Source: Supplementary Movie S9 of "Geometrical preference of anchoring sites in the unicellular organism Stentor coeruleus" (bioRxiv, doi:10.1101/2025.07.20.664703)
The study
The authors place single Stentor cells, cultured from a river sample, in thin agarose chambers with walls of defined shape (corner angle, depth, curvature). They film swimming and attachment to ask whether the shape of the surroundings affects behaviour.

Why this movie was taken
It is one of a set of close views of a swimming cell at differently shaped corners. Here the corner end has a curvature radius of 0.04 mm; a companion movie shows a radius of 0.18 mm. Single panel, brightfield under dim red light to avoid responses to light; no fluorescent marker or drug treatment is described. Each chamber holds one cell. For the chamber recordings the methods give 4 frames per second; playback is at 2× speed. No clock is visible in the frames supplied. Scale bar 0.5 mm. The legend does not say whether the chamber boundary is drawn onto this movie.

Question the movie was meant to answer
How do the cell's path, speed, shape and contact with the wall compare at different positions around this corner, if they differ at all?

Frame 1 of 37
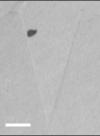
Stentor coeruleus is a single giant cell built like a cone. Its broad front carries the membranellar band, a ring of compound cilia that sweeps in food and helps drive swimming, and rows of shorter cilia cover the body. The narrow rear can form a holdfast for attachment. Beneath the cortex, contractile myonemes shorten the cell and microtubule ribbons help it re-extend, so a Stentor can be a long attached trumpet or a shorter, rounder swimmer. In other work, free cells swim front first while rotating about the long axis, and can reverse their ciliary beat or contract after mechanical stimulation. This chamber tests whether a narrowing, sharply tipped corner changes the path, speed, shape or wall contact.

The cell is now in the wide part of the wedge, where the walls are about 1 mm apart, far from the tip. It is only about 0.2 mm long and pear-shaped, so it is in the compact form, not the extended trumpet. Its blunt end, probably the front, lies at or very near one wall, while the tapered end points into open fluid, so the presumed holdfast is not on that wall. One frame cannot show whether it is arriving, turning or pausing; cilia are not resolved.

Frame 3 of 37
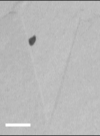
The cell is swimming along the wall toward the narrow end, turning its body as it goes. Its blunt end leads, which supports calling that end the front. That end starts almost head-on to the wall and swings to roughly 35–40° from it, while the tapered rear trails into open fluid. The body advances about 0.15 mm in two nearly equal steps, or about 0.3 mm/s if frames are 0.25 s apart, so the first frame probably caught a turn at the wall rather than a pause.

Ciliary thrust acting on a cell whose front is blocked by the wall would produce a torque that rotates it toward the wall's direction. Steering through an asymmetric ciliary beat could do the same, and these frames cannot separate the two. Length stays near 0.2 mm, giving no sign of a myoneme-driven contraction, and the steady advance argues against holdfast attachment. The front remains close to the wall, though actual touch is unresolved.

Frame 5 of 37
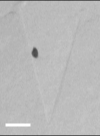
The cell has finished turning and now glides front first along the wall, faster than before. The angle between its long axis and the wall shrinks from about 40° to 20° and then to roughly 5° or less, and its track comes to run parallel to the wall. It covers about 0.25 mm, or roughly 0.5 mm/s at 4 frames per second, up from about 0.3 mm/s. Cilia need not be beating harder: while the front faced the wall, much of their thrust pushed into it, and alignment alone could redirect that thrust forward. A rise in beat frequency remains possible, since the cilia are unresolved.

The turn has carried the body to the wall's own direction and not past it, which fits passive alignment, though active steering is not excluded. The body stays compact, near 0.2 mm long, and its flank remains beside the wall, with true contact unresolved. The free flank still has about 0.6 mm of clearance from the opposite wall and the tip is more than 1 mm ahead, so this is probably a response to one wall, not to the corner.

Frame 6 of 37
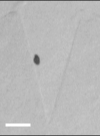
The cell has stopped turning and now cruises along the wall. It advances about 0.14 mm, or nearly 0.6 mm/s at 4 frames per second, similar to or slightly above its previous pace. Its path stays parallel to the wall and its long axis stays within about 5° of it. That the turn ends at the wall's direction strengthens the passive-alignment reading: once the body lies along the wall, little torque should remain. Near-wall flow or weak ciliary steering could also hold it there.

The flank keeps the same small gap or light contact, and at this speed the wall causes no obvious drag. The body remains about 0.2 mm long, with no sign of contraction or holdfast attachment. Its lopsided outline looks the same in both frames, so rolling is not evident, though sampling may miss it.

The free flank has roughly 0.55 mm of clearance and the tip is about 1.2 mm ahead, so the narrowing has no visible effect yet.

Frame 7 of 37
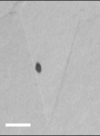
The cell keeps swimming front first along the same wall and is still gaining speed, although it has already lined up with the wall. It advances about 0.16 mm, or roughly 0.65 mm/s at 4 frames per second, up from just under 0.6. Its long axis and path both stay within a few degrees of the wall, so better alignment cannot explain this further gain. Stronger ciliary beating, a slight change in contact with the wall, or a body presenting a narrower profile could, and none can be told apart because cilia and true contact are unresolved.

The flank remains almost against the wall, and the body stays about 0.2 mm long, so neither contraction nor attachment is evident. The rear looks slightly less pinched than before. That could be the asymmetric body rolling as it swims, but the change is close to the blur and one frame cannot establish it.

The free flank still has nearly 0.5 mm of clearance, more than twice the cell's length, and the tip is about 1 mm ahead, so the opposite wall probably has little influence yet.

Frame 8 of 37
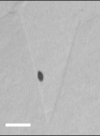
The cell keeps gliding front first along the same wall and speeds up a little more, so the converging walls do not yet hold it back. It advances about 0.17 mm, or 0.7 mm/s at 4 frames per second, a second small rise since it lined up with the wall. Its path and long axis both stay within a few degrees of the wall, so the gain comes from something other than turning, perhaps stronger ciliary thrust or less drag.

The outline changes modestly: the bulge on the wall-facing flank has flattened, the rear now tapers mainly from the free side, and the profile is slightly narrower. Length holds near 0.2 mm, so a lopsided body rolling about its long axis explains this better than contraction, which would widen it. That strengthens the earlier hint of rolling, but two views cannot give its direction or rate.

The flank remains almost against the wall. Clearance on the free side has narrowed to about 0.4 mm, still roughly three to four body widths, and the tip is about 0.85 mm ahead of the front.

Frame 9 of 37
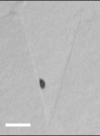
The cell cruises on along the same wall but no longer gains speed, and the asymmetry of its body now faces the other way, probably because it rolls as it swims. The wall-facing flank, which bulged a few frames ago, is now nearly straight, while the free flank bulges and the pointed rear lies on the wall side. Length and width hold near 0.2 and 0.1 mm, which argues against contraction. This continues the trend in the last interval and strengthens the rolling reading. Flattening against the wall could contribute, but contact is unresolved.

The cell advances about 0.15 mm, or roughly 0.6 mm/s at 4 frames per second, a slight drop from 0.7. Its path and axis stay within a few degrees of the wall, so lost alignment is not the reason. Free-side clearance is down to about 0.3 mm, nearly three body widths, and the tip is about 0.7 mm ahead; the second wall may be starting to add drag, but one small drop cannot show that. The cell does not turn away.

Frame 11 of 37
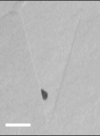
The cell has slowed but keeps swimming front first along the same wall toward the tip. It covers about 0.22 mm in two nearly equal steps, or roughly 0.45 mm/s at 4 frames per second, down from about 0.6 mm/s. Its path and axis stay within a few degrees of the wall, so lost alignment does not explain the drop. Free-side clearance is now just under 0.2 mm, less than two body widths, so the second wall may be adding viscous drag. Weaker ciliary beating or closer wall contact could also slow it, and the equal steps do not show progressive braking.

The bulge stays on the free flank and grows more distinct as the rear narrows into a point beside the wall. Slow rolling could produce this, but the lack of another side switch leaves a real change of shape possible. Length holds near 0.2 mm, arguing against strong contraction, and continued travel argues against attachment. The tip is about 0.45 mm ahead.

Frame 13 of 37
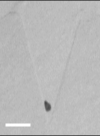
The cell drives deeper into the corner without slowing further, even though the second wall is now closing on it. It advances about 0.24 mm in two nearly equal steps, or just under 0.5 mm/s at 4 frames per second, the same as the last interval within error. Free-side clearance has meanwhile fallen from just under 0.2 mm to about 0.07 mm, less than a body width. Drag from the second wall should have grown as that gap closed, so the steady pace weakens it as the cause of the earlier slowdown, unless ciliary thrust rose to compensate.

The path stays parallel to the first wall, and the body neither reverses nor turns away. The pointed rear stays on the wall side and the bulge on the free side, with no sustained change in length or width. Neither myoneme contraction, holdfast attachment nor further rolling is therefore evident. The front is about 0.2 mm from the tip, roughly one body length, where the walls will soon be closer together than the cell is wide.

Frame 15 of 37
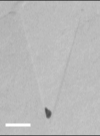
The cell has reached the end of its run and is braking sharply, probably because both walls now hold its widest part. It advances about 0.10 mm in the first step, or 0.4 mm/s at 4 frames per second, but only about 0.03 mm in the second, near 0.12 mm/s. Unlike the earlier slowdown, this one coincides with the free-side gap closing to the limit of the blur. The walls there are about 0.13 mm apart, roughly the cell's width, so contact or drag in a thin fluid film could cancel much of the ciliary thrust. Reduced beating, or the start of a reversal, could also slow it.

The front stops about 0.1 mm short of the tip, which is narrower than the body. Length stays near 0.2 mm and the axis parallel to the first wall, so neither contraction nor turning is evident. The free flank is slightly more indented behind the bulge, too little to show squeezing.

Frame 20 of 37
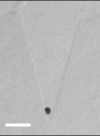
The cell stops, backs slowly out of the corner, then its outline abruptly shortens, more likely by tipping toward the viewing axis than by contracting. After a last advance of about 0.02 mm, it retreats rear first by roughly 0.05 mm over three steps, or 0.06 mm/s, with its axis almost unchanged. Reversed ciliary beating probably drives this, though release from a squeezed position could contribute.

In the final step, length falls from about 0.22 to 0.15 mm within 0.25 s. The front draws back about 0.05 mm while the rear shifts only slightly forward, the pointed rear rounds up, and the body darkens as its light path lengthens. Yet it stays about 0.12 mm wide. A myoneme contraction that keeps cell volume should widen it to about 0.14 mm, whereas a cell turning end-on shortens without widening. Contraction is not excluded on one frame: in other work it takes milliseconds, but it was seen only three times in over six hours of recording in cone-shaped swimmers (PMC9663998). The rear's earlier retreat argues against holdfast attachment.

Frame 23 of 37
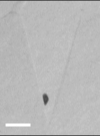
The cell has most likely turned end over end and is now swimming out of the corner, blunt front first. The taper reappears on the side facing the tip, opposite to where the pointed rear lay on the way in, and the blunt end leads toward the open chamber. Length returns from about 0.15 to 0.22 mm within 0.5 s and the body becomes paler. In other work, a contracted Stentor takes about 16 s to regain its cone shape (PMC9663998), so the short, dark outline was a cell seen nearly end-on. Swinging through the chamber's depth would avoid turning in a gap narrower than its length.

The cell moves out about 0.24 mm in three steps, speeding up from about 0.25 to 0.4 mm/s, several times faster than its earlier backing. That fits restored forward ciliary thrust, although continued reversal with a reshaped front cannot be excluded because cilia are unresolved. Stopping, backing, reorienting and swimming forward again match the avoiding reaction that Paramecium shows after contact with obstacles (PMC10206458). The flank stays beside the same wall, so turning around did not free the cell from that wall.

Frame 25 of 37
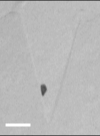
The cell is now swimming steadily out of the corner, blunt front first, along the same wall it followed in. It covers about 0.19 mm in two nearly equal steps, or just under 0.4 mm/s at 4 frames per second, so the speed-up after the turn has levelled off for now. The steady track, trailing taper and stable length of 0.23–0.24 mm support the end-over-end turn, with forward ciliary thrust restored.

The path runs parallel to the wall and the wall-facing flank stays against or very near it, while the axis opens slightly, from about 10° to 15–20° off the wall. Free-side clearance opens from about 0.16 to 0.25 mm, yet the cell remains slower than the 0.45–0.5 mm/s it held at similar clearances going in. Nearness of the second wall therefore cannot alone set the speed; ciliary output may still be below its earlier level, or wall contact may be closer.

The front edge looks flatter and squarer, perhaps as slight rolling brings the frontal field into profile. The bulge stays on the free flank, so no full side switch is evident.

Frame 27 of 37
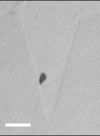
The cell is speeding up as it leaves the corner, and its front is beginning to lift off the wall. It advances about 0.10 mm and then 0.13 mm, or roughly 0.4 rising to 0.5 mm/s at 4 frames per second. The long axis, about 15° off the wall at first, opens to roughly 25° with most of the swing in the last step. The front now stands nearly 0.1 mm from the wall, while the tapered rear stays beside it.

Ciliary output may still be recovering after the turn, but less drag from the wall along the front flank could also raise the speed. The tilt probably comes from asymmetric ciliary thrust, or from the rolling of a lopsided body whose rear now curves toward the wall. Length holds near 0.23 mm, so contraction is not evident. The free flank has about 0.3 mm of clearance, so the cell has room to leave the wall; whether it does is still open.

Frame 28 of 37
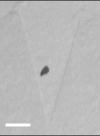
The cell has left the wall and is swimming front first into open fluid. Its long axis swings from roughly 25–30° to about 45° off the wall, and the tapered rear, which was beside the wall, now clears it by about 0.05 mm. The front is about 0.2 mm away, so the whole body has detached, which shows that wall-following is not permanent. Asymmetric ciliary beating, or helical swimming by a lopsided body, could drive this turn. The bulge stays on the same flank, so rolling is not evident.

The cell advances about 0.16 mm, or just over 0.6 mm/s at 4 frames per second, which restores its inbound cruising speed. Losing drag from the wall could account for this, as could ciliary recovery after the turn; the two happen together here. Length holds near 0.23 mm, so contraction is not evident. The track lies about 30° off the old wall, lagging the turning axis, and the opposite wall is still about 0.3 mm from the free flank.

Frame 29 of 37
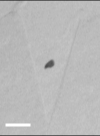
The cell keeps turning as it crosses the open fluid between the walls, so the turn probably comes from the cell itself. Its long axis swings a further 15° or so, to 60–70° off the old wall, although the rear now clears that wall by nearly 0.2 mm, up from less than 0.1 mm. With no wall touching the body, asymmetric ciliary thrust or the helical path of a lopsided swimmer explains the swing better than a push from the wall.

The cell advances about 0.16 mm, or 0.66 mm/s at 4 frames per second, slightly faster than the last step. The gain is much smaller than the one that came with leaving the wall, so any drag the wall imposed was probably mostly gone already.

The track now bends to about 50° off the old wall, carrying the front to within about 0.25 mm of the opposite wall. The notch behind the bulge deepens slightly, from bending or a small roll; length holds near 0.23 mm, so contraction is not evident.

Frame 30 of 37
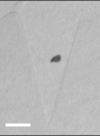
The cell keeps curving the same way without losing speed, so it is now heading obliquely for the opposite wall instead of straight out of the wedge. Its long axis swings another 15° or so, to nearly 80° off the old wall, while its rear is already about 0.3 mm clear of that wall. A similar swing at each of the last two steps, with no wall touching the body, strengthens the case for a steady turn made by the cell itself. A constant asymmetry in ciliary thrust, or part of a helical path, would produce it.

The cell advances about 0.17 mm, or nearly 0.7 mm/s at 4 frames per second, a touch more than in the last step. Its front is now about 0.15 mm from the opposite wall, with the axis 45–50° to it, yet it neither brakes nor veers away.

The notch behind the bulge is shallower and the other flank more rounded, so a slight roll or unbending is possible. Length stays near 0.23 mm, giving no sign of contraction.

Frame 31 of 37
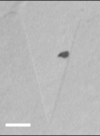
The cell has crossed the wedge without braking, and its front has now reached the opposite wall, so being close to that wall did not make it slow or veer away beforehand. It advances about 0.18 mm, or just over 0.7 mm/s at 4 frames per second, ending a small but steady rise since it left the first wall. Speed still climbing as the second wall nears fits growing ciliary output better than falling wall drag, although motion through the chamber's depth is unseen; a stop at the very end of the interval would be missed.

The axis swings another 10–15° in the same sense, to about 90° off the old wall, so the front meets the new wall more squarely, at roughly 60°. This continues the self-driven turn, probably from asymmetric ciliary thrust or a helical path. The front edge looks flatter, from pressing on the wall or from a slight roll, and the tip-facing notch is a little deeper. Length near 0.23 mm gives no sign of contraction.

If passive alignment now acts, as it may have at the first wall, the turn should reverse and carry the cell outward.

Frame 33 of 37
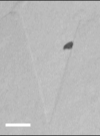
The second wall has reversed the cell's turn, as passive alignment predicted, and the cell now slides along it away from the tip. In open fluid the axis had swung the other way at every step; once the front is on the wall it swings back about 10° per step, from roughly 60° to 40° off the wall. A reversal that coincides with contact favours a torque from ciliary thrust pushing the blocked front against the wall, though a contact-triggered change in beat, or a new phase of a helical path, remains possible.

The body advances about 0.10 mm in each of two steps, or 0.4 mm/s at 4 frames per second, down from nearly 0.7. That repeats the slow, oblique phase at the first wall, so thrust spent against the wall could explain the slowing. The cell does not back up, unlike at the tip. The front edge lies almost flush with the wall, perhaps pressed there, while length near 0.23 mm gives no sign of contraction.

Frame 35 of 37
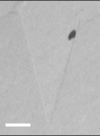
The second wall keeps turning the cell into line, and the cell speeds up as it aligns, repeating what happened at the first wall. The long axis closes from about 40° to 25° and then 15° off the wall, while the body moves parallel to it, front first and away from the tip. Speed rises only a little, from about 0.4 to 0.5 mm/s at 4 frames per second, as expected if less ciliary thrust is spent pushing the front against the wall. The same pairing at both walls strengthens passive alignment, although a contact-triggered change in ciliary beat would remain hidden.

The front stays against or very near the wall as the tapered rear swings toward it. Length holds near 0.23 mm, so contraction is not evident, and steady travel argues against attachment. The cell has not yet regained its open-fluid speed. The wedge wall ends about 0.2 mm ahead, where it bends outward into the wider chamber; whether the cell follows that bend is still open.

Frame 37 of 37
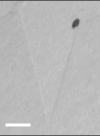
The cell has almost stopped turning and swims front first along the second wall, out to the mouth of the wedge. Its axis closes from about 15° to roughly 10° off the wall in the first step and then holds, or reopens by a few degrees as the front comes level with the bend. It covers about 0.24 mm in two equal steps parallel to the wall, or just under 0.5 mm/s at 4 frames per second. That the turn again fades near the wall's direction supports passive alignment, though contact-triggered changes in ciliary beat remain hidden. The speed is unchanged from the previous step and stays below the 0.6–0.7 mm/s held along the first wall, perhaps because the front still presses slightly inward. Length near 0.22 mm gives no sign of contraction.

The front is just reaching the outward bend, so whether it follows remains unknown. Over this one visit, the cell slowed at oblique wall contact, stopped and backed only at the tip, and swam fastest in open fluid or along the first wall. Attributing the tip response to curvature needs the blunter corner and more cells.

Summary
Stentor swims by ciliary beating, and its path reflects thrust, body asymmetry and wall contact. Times assume 4 frames per second. At 0–1 s this compact, pear-shaped cell, about 0.2 mm long, turned from facing one wall into line with it, and its speed rose from about 0.3 to 0.5 mm/s. Already aligned, it sped up further to 0.7 mm/s by 1.75 s, slowed to 0.45–0.5 mm/s by 2.5 s, and stopped about 0.1 mm from the tip soon after 3.5 s. It backed out slowly, probably by ciliary reversal, then appeared short and dark but no wider at 4.75 s. By 5.5 s it was leaving with its taper toward the tip, so it most likely tipped end over end. Contraction fits poorly: it should widen the body, and re-forming the cone takes about 16 s in other work (PMC9663998), not 0.5 s. The cell left the wall by 6.75 s and curved across open fluid at 0.6–0.7 mm/s. It met the opposite wall at 7.5 s, slowed to 0.4 mm/s, aligned, and reached the wedge mouth by 9 s. No attachment was seen.

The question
The movie answers this partly. Path, speed and shape differed with position. The cell ran straight along the walls (frames 5–13, 22–26, 35–37), curved in open fluid (28–31), and stopped and backed only at the tip (15–20). Speed was 0.55–0.7 mm/s along the first wall, 0.3–0.4 at oblique contact, near zero at the tip, and 0.6–0.7 in open fluid. The outline shortened only near the tip (20–21), probably from tilting. Flanks stayed close to walls, but contact is unresolved, as are cilia. In the companion movie with the blunter corner, one cell slowed to about 0.15 mm/s and turned around the tip in the plane, without backing or shortening. That contrast suits a role for tip width, but one cell and one visit per corner cannot establish an effect of curvature.

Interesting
1. The cell reversed its heading where the gap was narrower than its length, then left front first. It probably swung through the chamber's depth, which would allow escape from tight spaces. Stopping, backing, reorienting and swimming on resembles the avoiding reaction of Paramecium (PMC10206458). Fairly sure of the turn: in the companion 30-degree-corner movie a larger cell backs, rounds up without widening, and leaves with its taper reversed. Less sure that contact triggered it. Film from the side at high speed, and vary chamber depth.

2. In open fluid the cell turned 10–20° per frame, then turned the opposite way on wall contact. This suggests an intrinsic curve overridden by wall torque. Fairly sure of the reversal, less of its cause. Cone-shaped Stentor usually swim straight (PMC9663998), so a lopsided front may bend the path; in other ciliates, cilia that stall against a wall supply a torque (PMC6284593). Image cilia during contact, and compare with a model of passive alignment and with tracks far from walls.

3. The cell was slower leaving than entering at similar clearance from the second wall, then kept gaining speed even as it neared the opposite wall, so geometry alone did not set speed. Ciliary output may recover gradually after reversal. Low certainty from one pass; closer wall contact could explain the slow exit, though the cell at the blunter corner also left slowly, near 0.3 mm/s. Measure beat frequency and calcium over repeated visits.

